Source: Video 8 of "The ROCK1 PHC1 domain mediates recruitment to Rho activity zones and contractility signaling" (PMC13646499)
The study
The authors use TIRF microscopy, which detects fluorescence at or near the plasma membrane at the cell base, to study how ROCK1 relates to local Rho activity during contraction pulses in adherent human U2OS cells.

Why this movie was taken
It compares full-length ROCK1 with versions carrying point mutations. Three panels, each a representative cell in two greyscale channels: left, mCitrine-GEF-H1 C53R, a constitutively active Rho activator expressed to stimulate pulses and used as a reporter of Rho activity; right, an mCherry-tagged ROCK1. A: unmutated ROCK1. B: ROCK1mutRBD (N1004T/L1005T, in the Rho-binding domain of the coiled coil). C: ROCK1mutRBDmutCPH (the same two plus F1174A/L1199A/E1203K/A1292R in the C-terminal PHC1 domain). Imaging began 42 h after plating on collagen-coated glass, at 7.5 frames/min; the printed clock runs from 00:00 to 29:52 min:sec. The file has fewer frames than that rate implies, so some may be skipped. Scale bars 10 µm.

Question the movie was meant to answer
How does the ROCK1 signal behave in space and time relative to the GEF-H1 signal in each panel, and does this differ between the three ROCK1 versions?

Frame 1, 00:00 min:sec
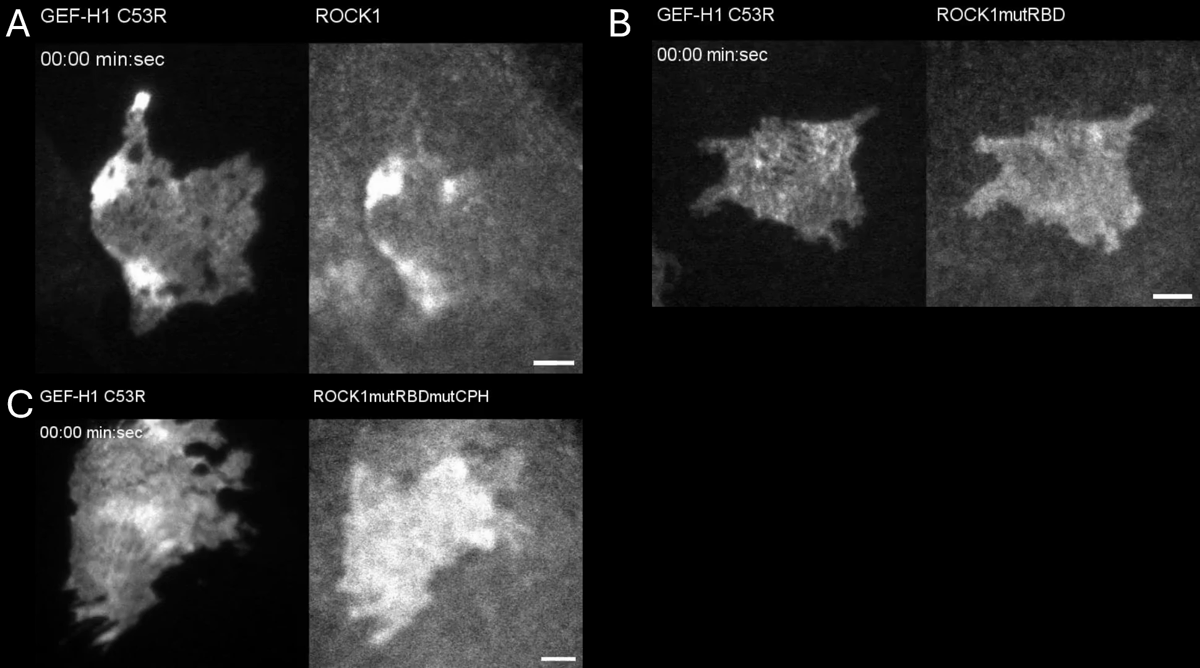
Each cell is running a Rho contraction circuit at its adherent base. GEF-H1 loads Rho with GTP, and in earlier work active Rho recruited more GEF-H1 to the membrane, which is why GEF-H1 can report Rho activity. Active Rho also engages ROCK, which drives myosin II contraction, and delayed inhibition linked to myosin is thought to end each pulse. The C53R mutation frees GEF-H1 from microtubules, keeping the activator available. ROCK1 could reach these sites through its coiled-coil Rho-binding domain, its C-terminal PHC1 module, which can bind lipids and may also contact Rho, or both; the mutants test these routes.

The unmutated ROCK1 is already strongly localised: it gathers in patches along the cell's concave edge, largely where GEF-H1 is also enriched. The match is imperfect, since GEF-H1 is intense at the tip of the thin protrusion where ROCK1 is faint, and ROCK1 has a separate spot without an equally bright GEF-H1 partner. ROCK1mutRBD fills its cell's footprint fairly evenly while GEF-H1 forms small foci there. The double-domain mutant is also diffuse beneath a broad GEF-H1-rich zone. These even signals may be mostly cytosolic protein near the base. One frame cannot show pulses or a delay between GEF-H1 and ROCK1.

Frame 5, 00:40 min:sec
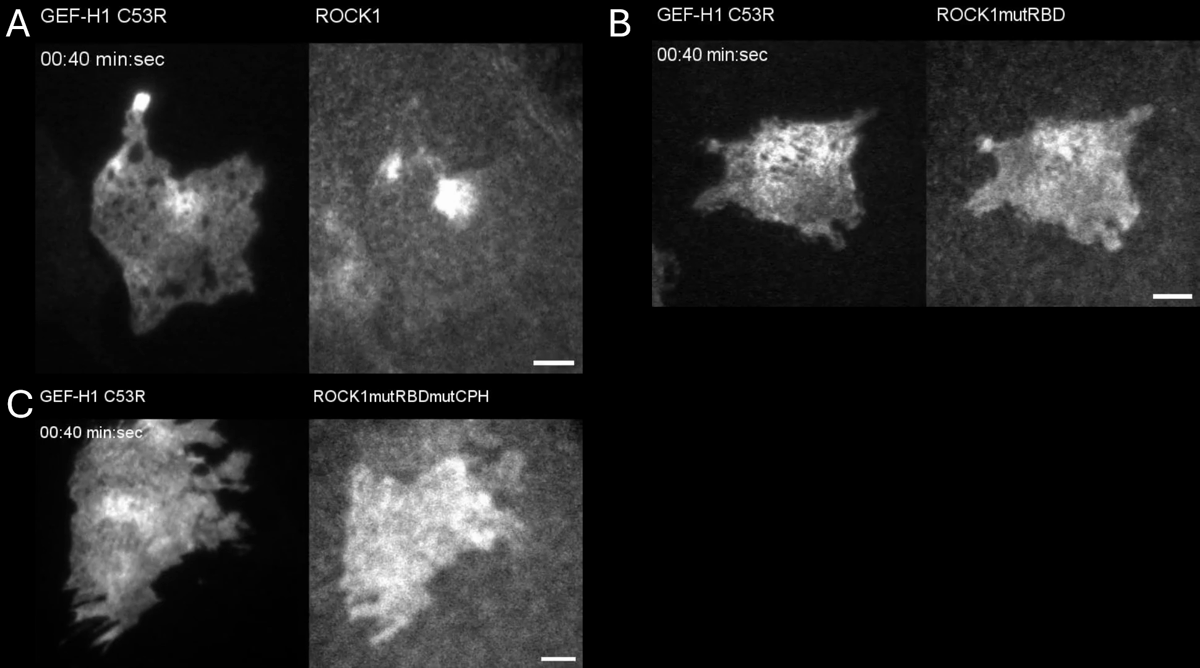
The unmutated ROCK1 is turning over with the Rho pulses: within 40 s the pulse along the concave edge dies away as another grows further inside the cell. GEF-H1 and ROCK1 both leave the lower patch, both shrink in the upper one, and both build at the new site. The ROCK1 spot I called unpaired was therefore probably a pulse just starting, with GEF-H1 still weak there. Loss of active Rho would release both proteins, consistent with delayed inhibition, but the sparse time points cannot settle which moves first. GEF-H1 stays bright at the protrusion tip without much ROCK1, so not all GEF-H1 there need report pulsing Rho.

GEF-H1 also rises across the upper part of the ROCK1mutRBD cell, and this mutant becomes modestly enriched there, so its signal is not simply uniform. Remaining binding, perhaps through PHC1, could explain this. The double mutant shows no clear patch matching its GEF-H1-rich zone.

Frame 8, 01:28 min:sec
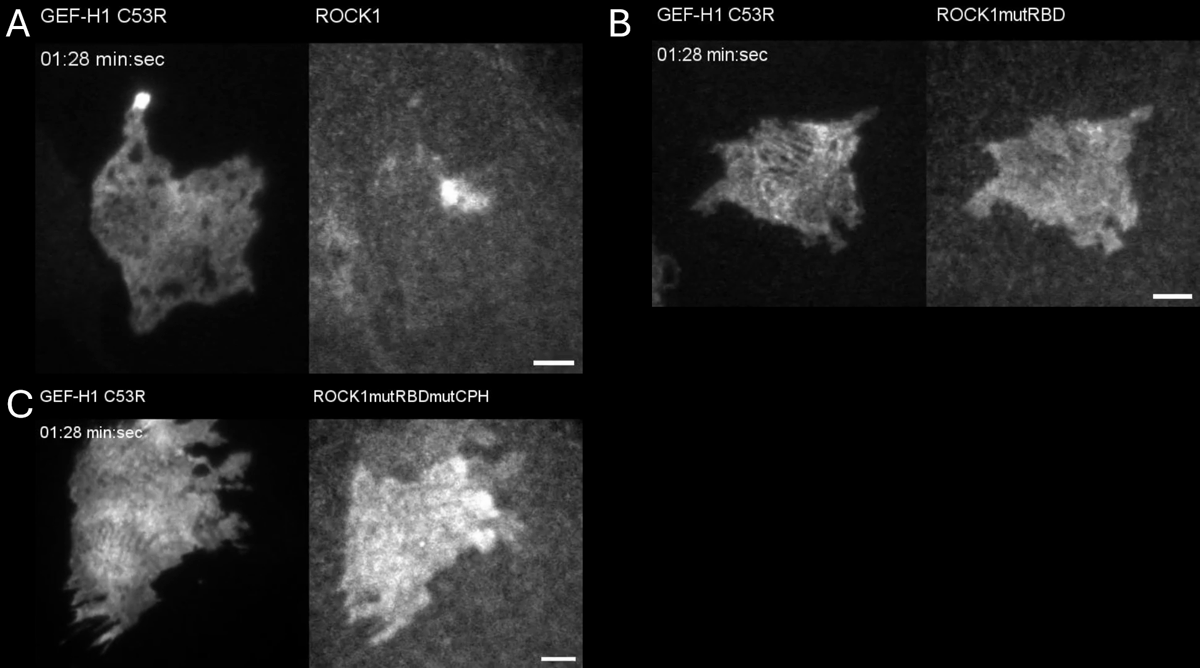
ROCK1mutRBD is clearly recruited to Rho pulses, so the RBD mutation has not abolished targeting. A GEF-H1-rich zone sweeps from the upper part of that cell toward its lower left side over about 30 s, the mutant travels with it as a bright patch, and both subside by 01:28. This is much stronger than the modest enrichment I noted before. A travelling pulse would arise if Rho activates neighbouring membrane while inhibition builds behind it.

In the unmutated cell, GEF-H1 peaks at the inner site near 00:56 and is nearly gone by 01:28, but ROCK1 remains in a shrinking bright patch. ROCK1 may release more slowly, held by several contacts at once, although differences in display contrast could exaggerate the lag.

In the third cell the GEF-H1 band fades. The double mutant is at most about 10% enriched under it and forms no distinct patch, which supports PHC1 as the main remaining targeting route, though this pulse is weaker.

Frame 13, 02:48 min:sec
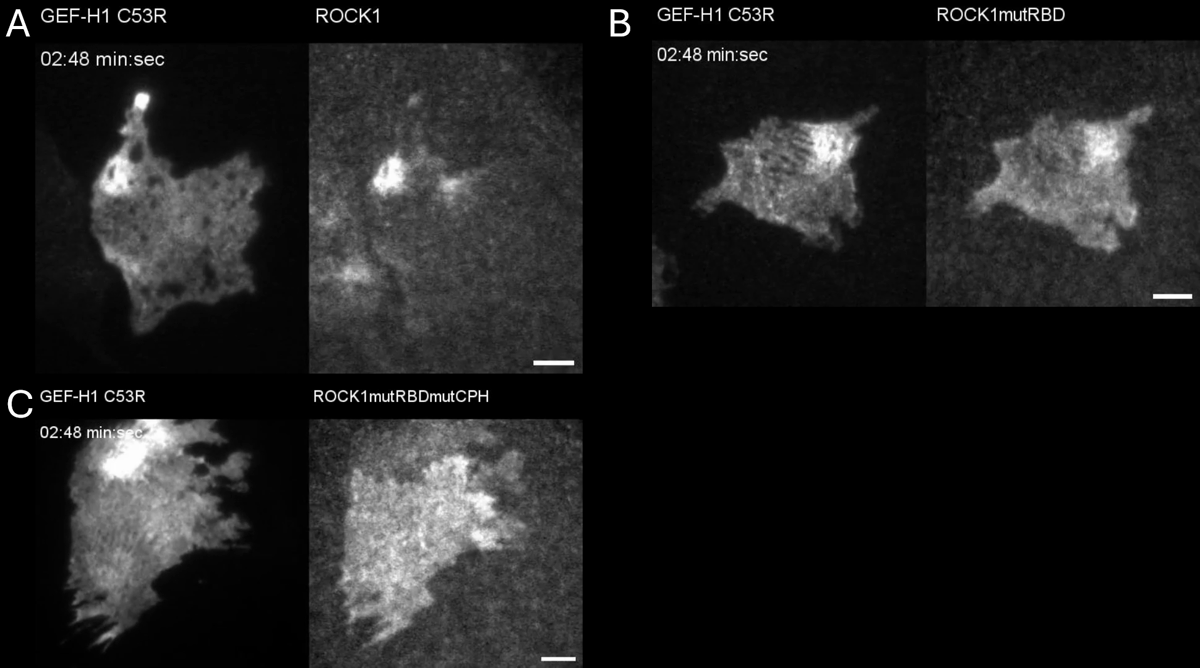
Each cell fires a new Rho pulse, and unmutated ROCK1 assembles almost in step with it. Below the thin protrusion, GEF-H1 and ROCK1 both appear as small foci around 02:00 and grow into overlapping patches by 02:48, so any loading delay is probably under 16 s. ROCK1 at the old inner site dwindles over about a minute after GEF-H1 has gone, strengthening the case for slower release. Another ROCK1 patch lies outside the GEF-H1-labelled cell, probably in a neighbour with little reporter, so it does not indicate a mismatch.

ROCK1mutRBD is recruited again as GEF-H1 surges near the upper corner, roughly two minutes after the earlier pulse, so its targeting is reproducible.

The third panel now has a strong GEF-H1 pulse, mostly beyond a sharp border where the double mutant is scarce, perhaps in a neighbouring cell. The mutant's dim signal there also climbs by about a third or more, without becoming a conspicuous patch. This could be weak residual recruitment, or a little GEF-H1 fluorescence leaking into a channel with little mutant to hide it.

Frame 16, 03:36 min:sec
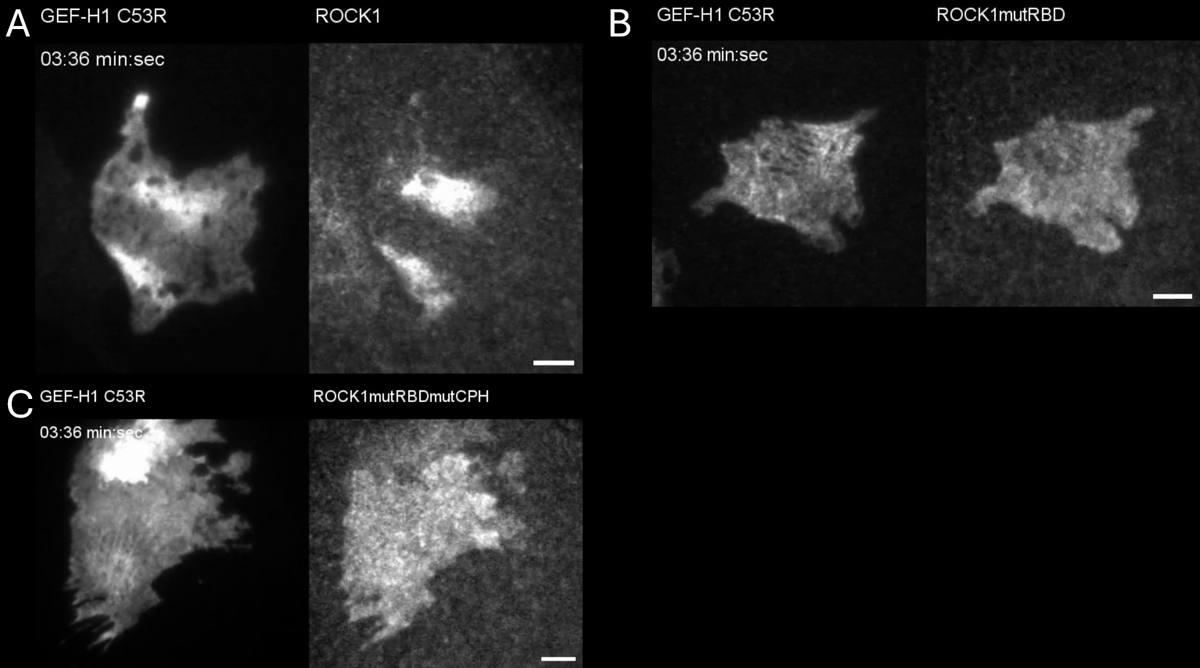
Unmutated ROCK1 follows the Rho wave as it spreads. GEF-H1 and ROCK1 leave the focus below the protrusion and extend inward to the old inner site, forming an overlapping band by 03:36. A second pulse starts on the concave edge at 03:04, and within 16 s both proteins stretch along that edge, about three minutes after its first pulse. The membrane there has evidently recovered from inhibition.

At the inner site, ROCK1 brightens by 03:04, before GEF-H1 is clearly enriched. The small patch I read as slowly released ROCK1 may therefore have included early re-recruitment, weakening that argument. ROCK1 may detect rising active Rho before feedback recruits much GEF-H1, though the GEF-H1 display may hide a weak start.

ROCK1mutRBD fades with GEF-H1 over roughly 30–50 s, so its residual binding remains reversible. It also forms a second, brief patch at the lower-left margin around 03:04–03:20, over modestly raised GEF-H1. In the third panel GEF-H1 intensifies beyond the border, and the scarce double mutant signal there rises a little further with it, so weak recruitment or leakage between channels remains open.

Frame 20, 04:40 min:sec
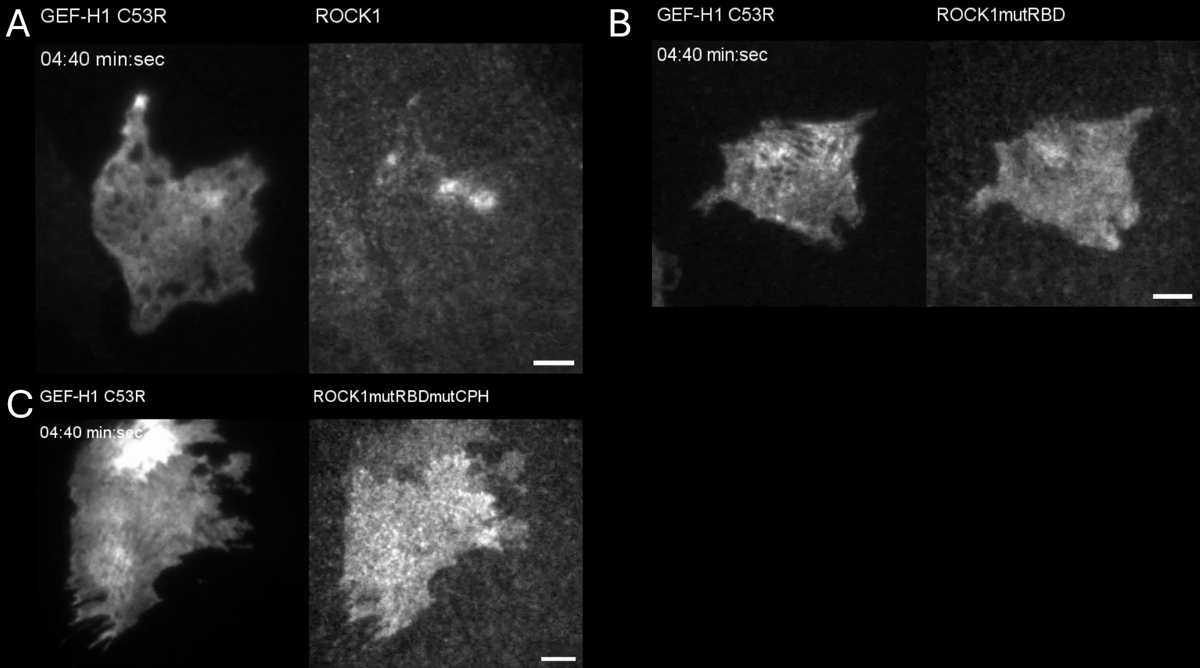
The unmutated cell is shutting down both Rho pulses, and ROCK1 leaves the membrane with them. Along the concave edge, GEF-H1 and ROCK1 are still bright at 03:52 but almost gone by 04:08. A last ROCK1 spot there clears by 04:24, so slow release cannot be a fixed property of ROCK1. The inner pulse retreats toward the opposite side of the cell and shrinks; by 04:40, ROCK1 remains as two foci over weak GEF-H1. Pulses probably end abruptly once inhibition outruns Rho activation, while leftover active Rho may retain ROCK1. A small ROCK1 focus also returns below the protrusion without clear GEF-H1 enrichment, perhaps another early start.

The ROCK1mutRBD cell fires again by 04:40, roughly two minutes after its last pulse, and the mutant again forms a modest patch with GEF-H1.

In the third panel, the intense GEF-H1 zone shifts slightly but persists, while the double mutant's weak rise beyond the border begins to fall. A smaller GEF-H1 pulse also appears inside the mutant-rich area near 04:08, and the mutant there brightens by less than a tenth. Any recruitment is thus far weaker than that of ROCK1mutRBD.

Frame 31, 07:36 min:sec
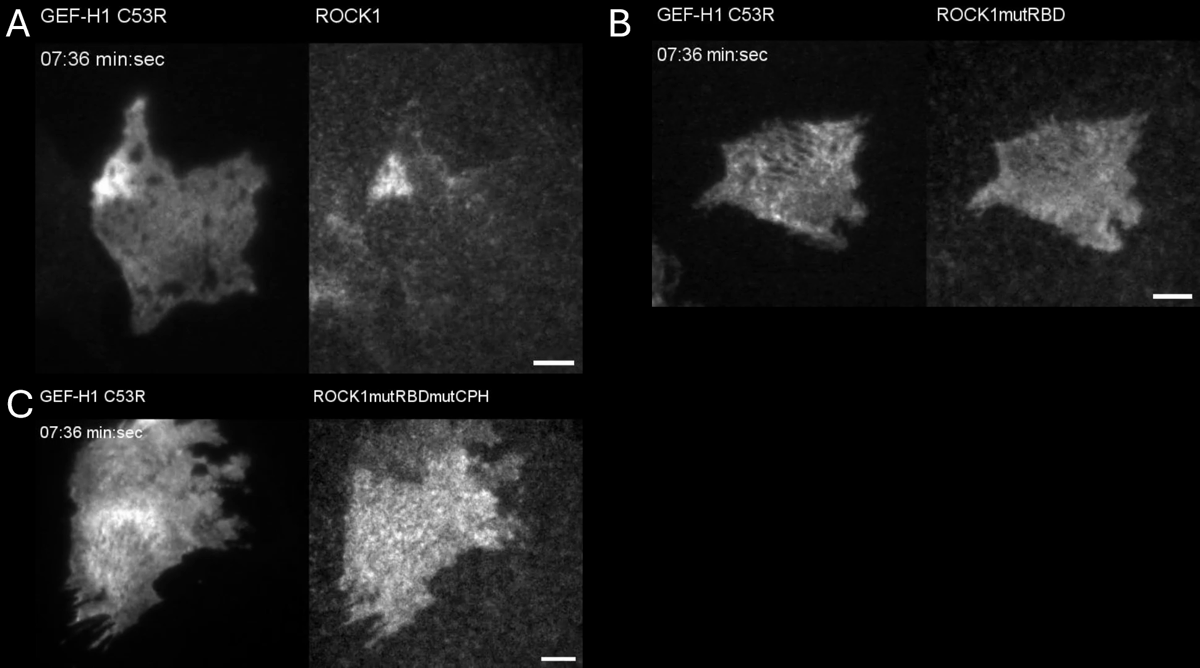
The double mutant now gets its cleanest test, and it joins a Rho pulse only faintly. The old pulse beyond the border dies out by 06:00. By 07:04 GEF-H1 surges well inside the area where the double mutant is abundant, rising by about three quarters, then becomes an arc with dimmer membrane behind it, as expected of a wave leaving inhibited cortex. No patch is obvious to the eye, but the mutant in that zone brightens by about 15% in step with GEF-H1 and is falling back by 07:36. In this study's other movies, soluble mCherry shows no such rise under GEF-H1 pulses, so the change is probably real. Losing PHC1 function as well as the RBD therefore removes most targeting, perhaps not all. The mutant might still ride on endogenous ROCK1, since ROCK2 at least is a constitutive dimer (PMC4686654).

ROCK1mutRBD again travels with GEF-H1 toward the lower part of its cell, then disperses by 06:00.

Unmutated ROCK1 nearly clears by 05:44 after a brief lower focus. Both proteins spread along the lower-left edge by 06:32; at 07:04 ROCK1 foci outlast GEF-H1. By 07:36 they share a patch below the protrusion, while GEF-H1 dims at its tip, so that pool is not permanent as I implied.

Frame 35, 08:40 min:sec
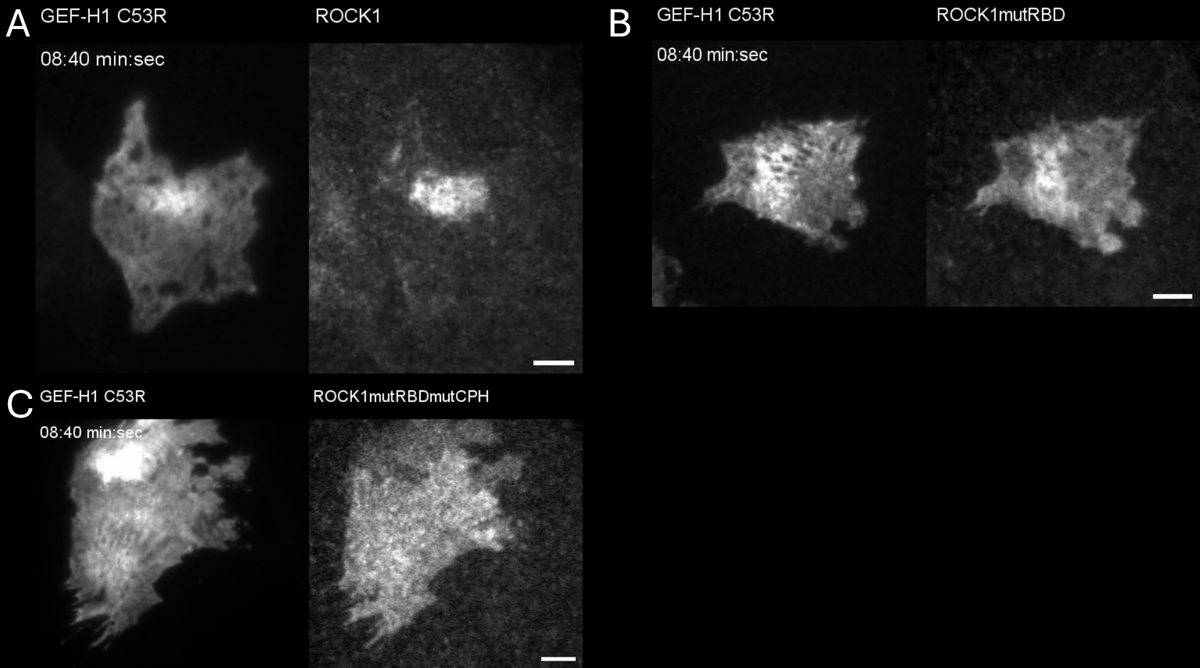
The Rho pulse in the unmutated cell leaves the base of the protrusion and travels inward, reusing the route seen around 02:48–03:36, and ROCK1 travels with it. GEF-H1 and ROCK1 spread together by 08:08 and share the inner site by 08:24, while some ROCK1 still trails near the protrusion after GEF-H1 has faded there. By 08:40 GEF-H1 is dimming but ROCK1 stays compact and bright. Their spread is closely coupled, whereas ROCK1 probably leaves later, through residual active Rho or slower unbinding.

The ROCK1mutRBD cell is quiet until 08:08. The mutant forms faint foci at 08:24, with little clear GEF-H1 rise, and both form a strong band across the cell by 08:40. Early recruitment, if real, would therefore not require an intact RBD.

In the third cell the older GEF-H1 arc fades and the double mutant there loses its slight excess. An intense pulse ignites beyond the border from 08:08, and the mutant's dim signal rises with it. Because so little mutant lies there, leakage from very bright GEF-H1 is harder to exclude than for the 07:04 pulse.

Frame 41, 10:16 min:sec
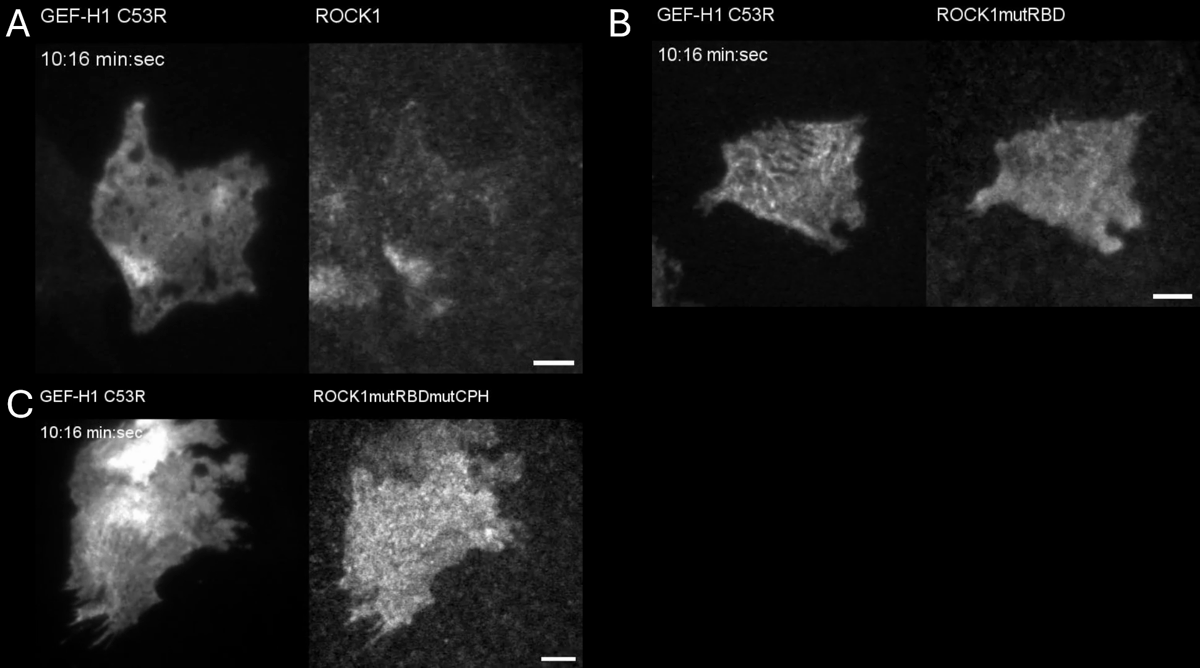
The unmutated cell ends its inner Rho pulse and fires another on its lower-left edge, about three minutes after that edge's last one. GEF-H1 is largely gone from the inner site by 09:28, while a last ROCK1 focus clears by 09:44, repeating the late exit. At the edge both proteins appear by 09:44 and grow together. By 10:16 GEF-H1 also rises weakly at the opposite side with little ROCK1, so ROCK1 does not always brighten first. The neighbour's ROCK1 patch brightens too, probably its own pulse.

ROCK1mutRBD follows its wave to the upper right corner, opposite to the first sweep, so the route is not fixed. By 09:44 the mutant has fallen to about half its peak while GEF-H1 keeps about four fifths of its own, unlike the trailing of unmutated ROCK1. Perhaps an intact RBD prolongs retention.

In the third cell, GEF-H1 pulses on the left side of the mutant-rich area from 08:56 and then builds as a band across it. The double mutant brightens by only about 10–15% in each zone in turn, a second sign of faint residual coupling rather than a complete loss.

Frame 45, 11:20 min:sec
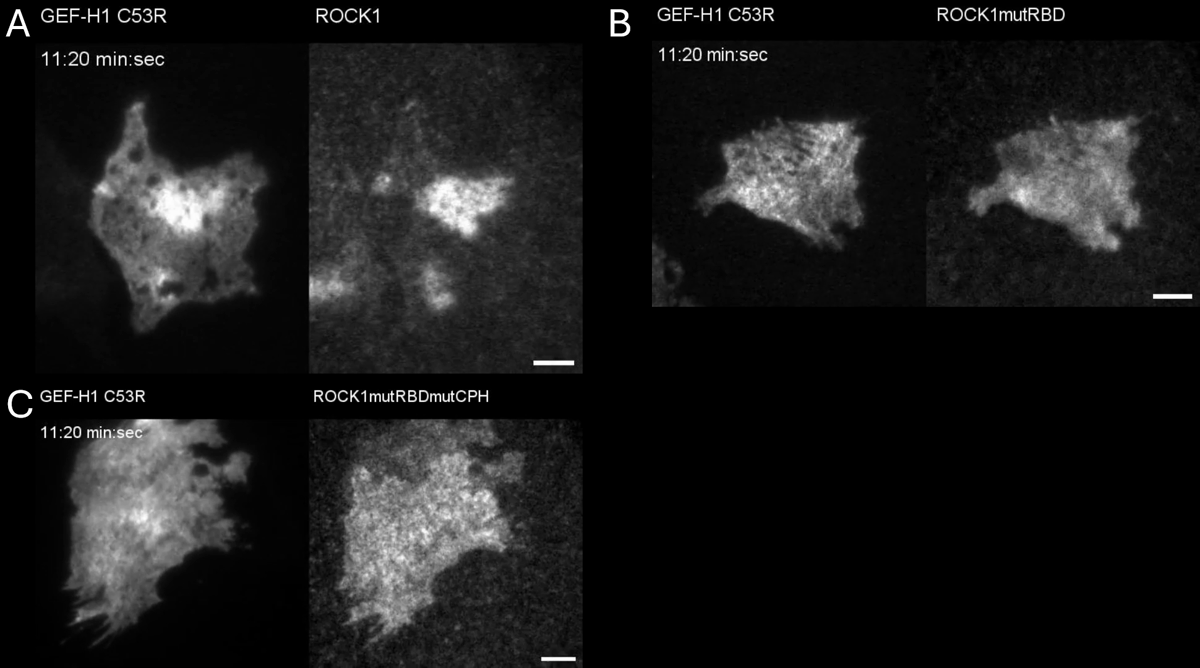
The unmutated cell turns the weak GEF-H1 rise on its far side into a full Rho wave, and ROCK1 joins once the wave is under way. GEF-H1 was already faintly raised there at 10:16. ROCK1 gathers by 10:32, a loading delay of about 16 s or less, and both then spread inward. By 11:20 GEF-H1 is brightest at the inner part while ROCK1 still fills the dimming region behind it, so late exit recurs within a moving wave. The lower-left pulse likewise fades to a GEF-H1 remnant while a ROCK1 patch persists. Both proteins also form a new small focus below the protrusion.

ROCK1mutRBD collects along the lower margin by 10:48, forms a clear patch with GEF-H1 at 11:04, and largely disperses by 11:20 while GEF-H1 remains raised. This second early exit strengthens the idea that the RBD prolongs retention.

In the third cell both GEF-H1 zones subside, and the double mutant loses its slight excess in each of them, as weak recruitment would predict.

